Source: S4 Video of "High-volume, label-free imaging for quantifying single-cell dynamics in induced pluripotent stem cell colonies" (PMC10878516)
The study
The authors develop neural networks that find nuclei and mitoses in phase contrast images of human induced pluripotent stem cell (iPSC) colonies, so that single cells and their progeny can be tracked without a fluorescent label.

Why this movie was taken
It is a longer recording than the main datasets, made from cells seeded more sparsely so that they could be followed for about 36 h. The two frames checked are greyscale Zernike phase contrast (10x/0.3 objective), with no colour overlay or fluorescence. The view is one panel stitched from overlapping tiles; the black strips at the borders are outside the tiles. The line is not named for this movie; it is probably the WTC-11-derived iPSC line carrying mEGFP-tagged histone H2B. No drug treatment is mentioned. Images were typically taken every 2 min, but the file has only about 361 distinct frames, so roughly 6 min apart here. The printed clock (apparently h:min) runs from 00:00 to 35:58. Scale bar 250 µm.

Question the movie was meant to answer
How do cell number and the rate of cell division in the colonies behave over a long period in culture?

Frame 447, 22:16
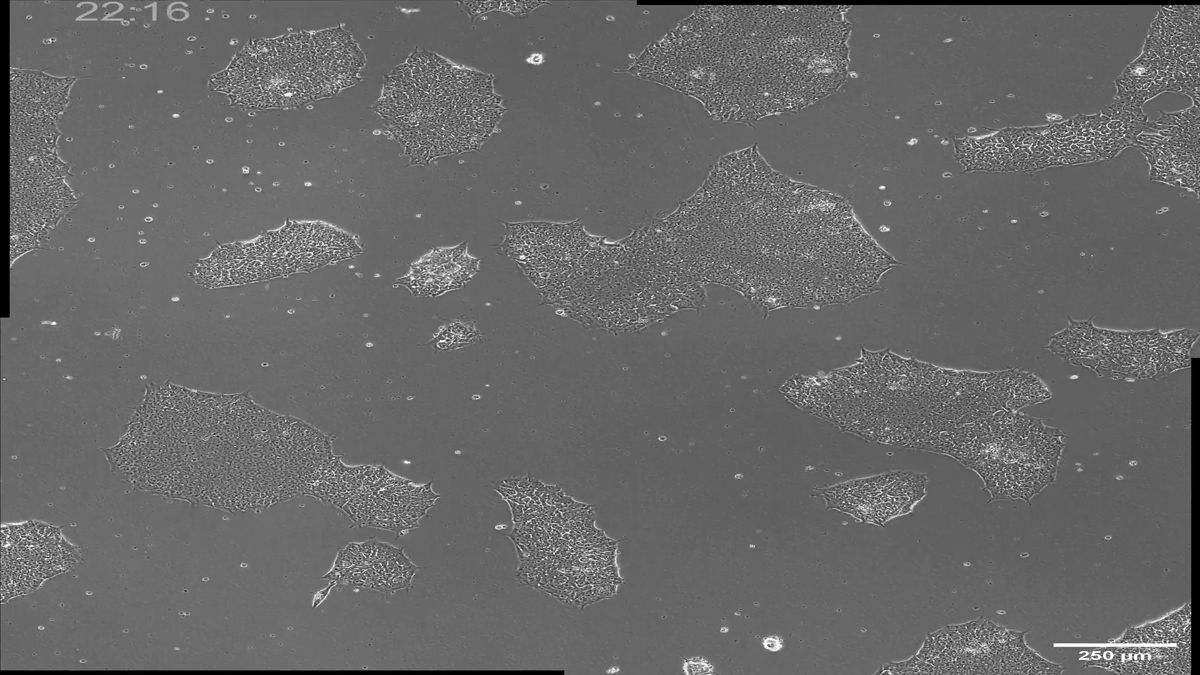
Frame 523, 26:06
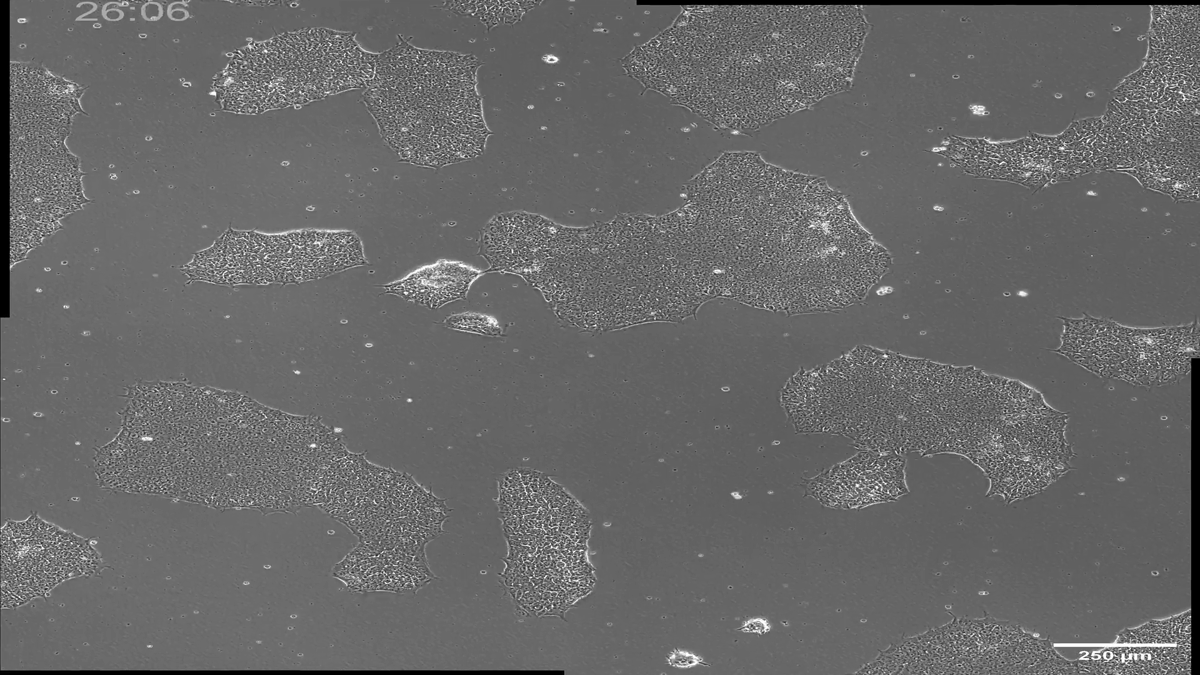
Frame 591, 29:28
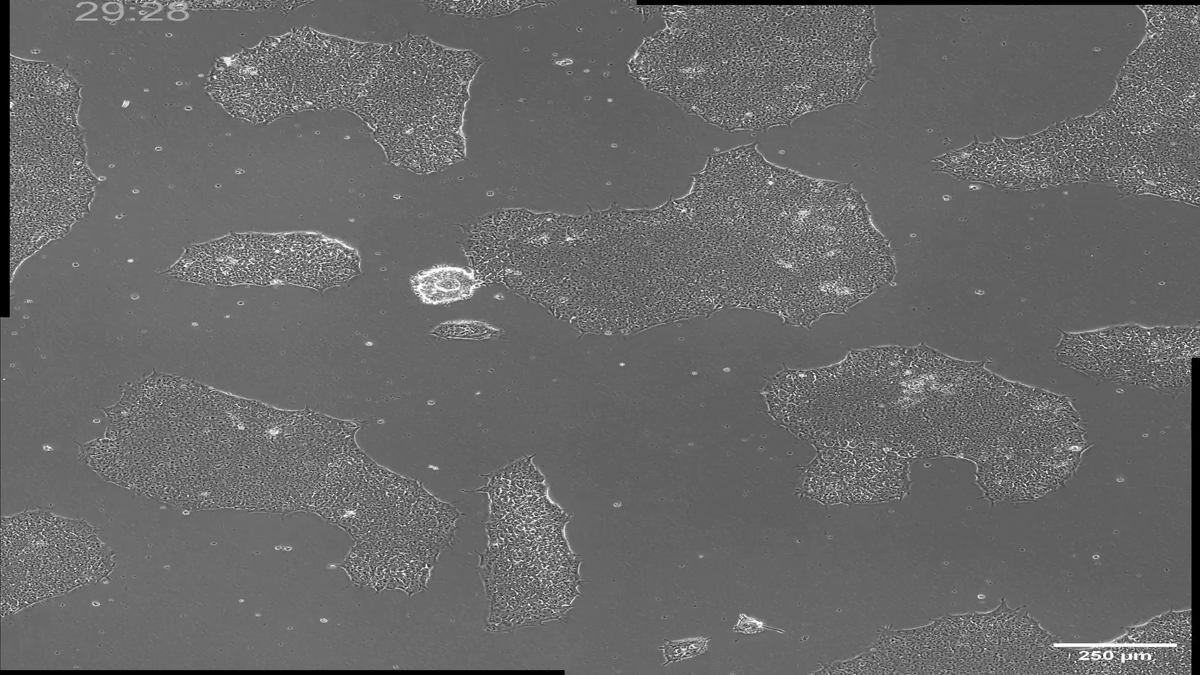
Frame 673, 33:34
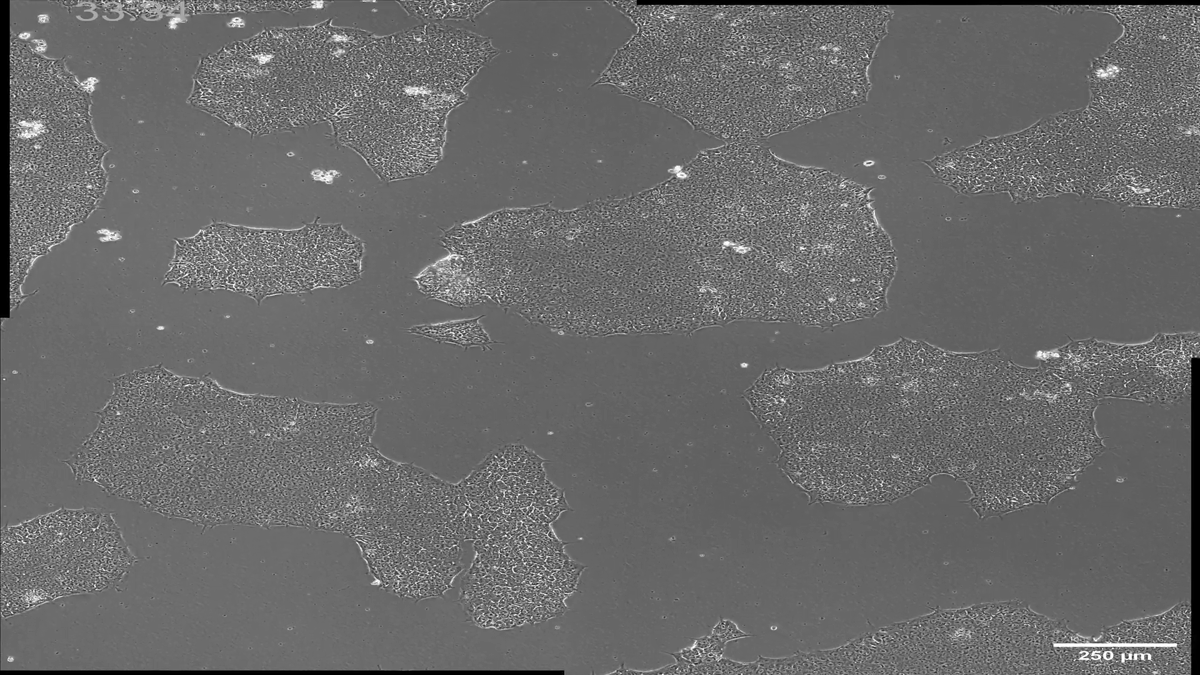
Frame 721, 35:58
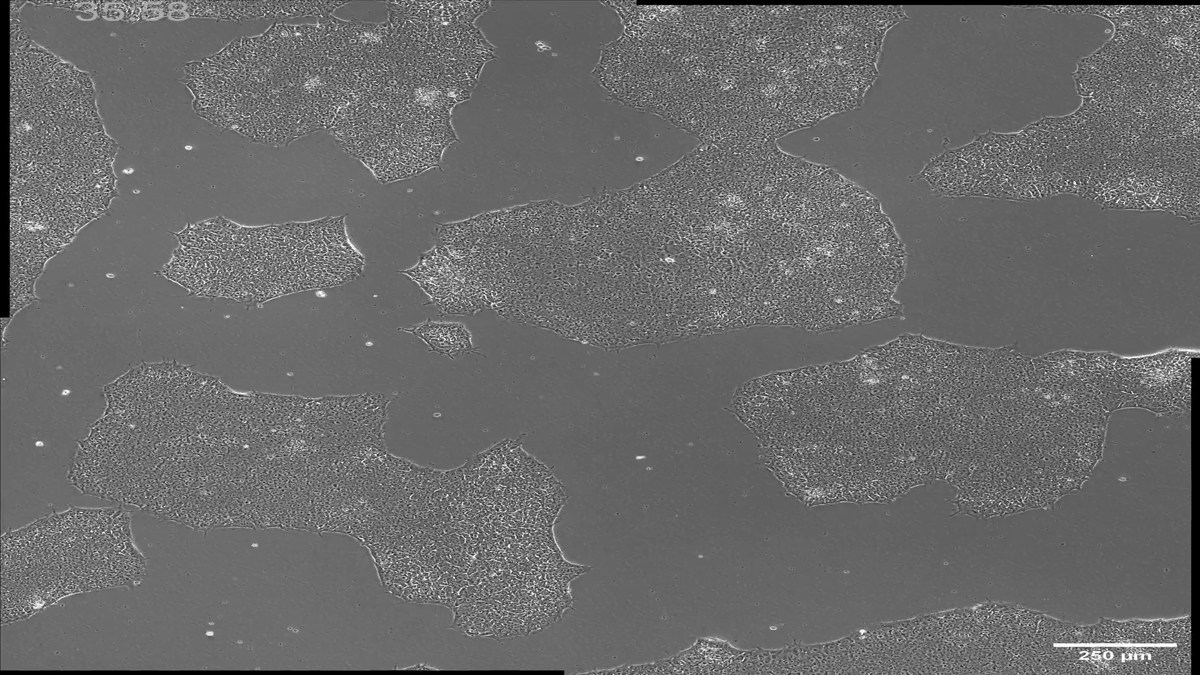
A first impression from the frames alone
First contact may be followed by contraction of the smaller partner before it is absorbed. The frames show a sequence: the cluster is spread when a thin bridge forms around 24:36, brightens and rounds to a maximum near 28:22-29:28, then flattens as the junction broadens. The right-hand neighbour of the lower-left sheet also looks more compact, with a brighter upper edge, at 19:30 after bridging near 16:30, then broadens by 20:36. The free end of the V-shaped sheet brightens after its contact at 14:18. The tiny unbridged group just below the cluster stays flat at 28:46-29:28, which argues against a field-wide disturbance at that time. Tension-dependent reinforcement of cadherin junctions is established; contact-triggered contraction of the whole small partner is inference. Small clusters also contract without contact, so coincidence is possible.

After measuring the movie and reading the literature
One bridged stem-cell cluster contracts; contact not shown causal
One small stem-cell cluster balled up and brightened after a thin bridge joined it to a large sheet, then flattened into it, but only 1 of 8 measured contacts did this and an untouched smaller cluster balled up as strongly.

The movie follows human iPSC colonies as they grow and fuse. The first reader proposed that first contact makes the smaller partner contract before it is absorbed.

The evidence against the general claim comes first. Of eight contacts aligned at time zero, one shows area loss with brightening, about what unbridged colonies give by chance (20 of 226 overlapping windows, 4 of 10 colonies). The tests that could settle cause (bridge cutting, myosin or E-cadherin inhibition, many size-matched contacts) cannot be run on this material.

The one event is real. A bridge appears at 24-25 h. The cluster spreads until 25.6 h, loses its upper edge, then two hours later its far-left anchor. Area falls by 27% and the bright-pixel fraction rises from 0.23 to 0.53 before it re-spreads and is absorbed. Background is steady and an unbridged neighbour stays dim.

The two supporting cases fail. The neighbour of the lower-left sheet keeps 99% of its area. The V-shaped sheet keeps growing, and its bright end coincides with brightening of isolated colonies in the same hours. In three other movies no partner clearly rounds up, by eye; one S2 partner narrows as it is drawn in, and one S5 partner brightens under strong light.

Contact is not necessary for contraction. The tiny cluster below the main one halved its area and turned bright at 2-4 h while touching nothing, then re-spread near 18 h. The main cluster had a weaker contraction before contact.

One measurement goes the other way. Among unbridged colonies of similar size, none contracts as strongly (0 of 126 windows, 7 colonies), against 1 of 6 contacts. One event cannot separate a bridge effect from coincidence. I favour spontaneous contraction at about 60% and a bridge effect in this cluster at about 25%. That contractility overcame grip on the substrate is inference, in line with models where small clusters retract.

The source paper plots only counts, mitosis rate and interdivision times from this movie. Its S1 Text notes small colonies retracting into bright, rounded areas after media change, and PMC4743914 measures contraction with brightening in hESC colonies. The contraction is thus of a known kind. What is left is a contact trigger that was not found in print in these searches and rests on one event.

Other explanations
(1) Bridge or contact triggers contraction in this one cluster (about 25%). For: timing; strength unmatched in its size class; far tip withdraws toward the bridge (xmin 377 to 407). Against: 7 of 8 contacts negative; no clear repeat in 3 movies; first retraction is of the upper edge, across the bridge axis. (2) Local unrecorded disturbance or declining health (about 10%). Against: it re-spreads and joins the sheet. (3) Field-wide change in medium, temperature or focus at 26-29 h (about 5%). Against: the unbridged neighbour and label 16 stay flat and background is steady. In the 14-20 h comparison cases, brightening shared with unbridged colonies is the likelier explanation. (4) Segmentation artefact: excluded for the main case by eye and a tight mask; it may account for the apparent loss of label 13 (0.45 of area, brightness +0.02), whose pixels pass to its partner.

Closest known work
Nearest opened: PMC4743914: hESC colonies in time-lapse lose area while bright-to-total area rises during an initial contraction, ascribed to temperature/CO2 change, and dying colonies contract again. Same readout; no colony contact. PMC10878516 (opened, S1 Text): small iPSC colonies retract and turn bright and rounded after media change; no contact link. PMC8786814 (opened): active-fluid model in which contractility against traction makes small clusters retract; no fusion, no stem cells. Abstracts only: PMC4585749, higher myosin activity and traction at hESC colony edges; PMC2500174, Rho-Rock-myosin and ES cell contacts. Left as new: only a single delayed contraction after bridging, with cause untested. Six searches found no paper on it.

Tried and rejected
Label propagation after merging fails once junctions broaden; label 13 was dropped from the aligned test after viewing, as were larger partners 32, 9 and 34, none of which contracted (ratios 1.10, 1.04, 1.03). A small early merge (frames 145-213) was judged by eye only: no new round-up, though the outer edge stays bright. An episode counter gave 9 unbridged episodes in 362 colony-hours, several of them marginal noise in tiny clusters, so windows were preferred; these overlap and come from few colonies, so no P value is given. Thresholds were varied: the main event passes all, the base rate does not.

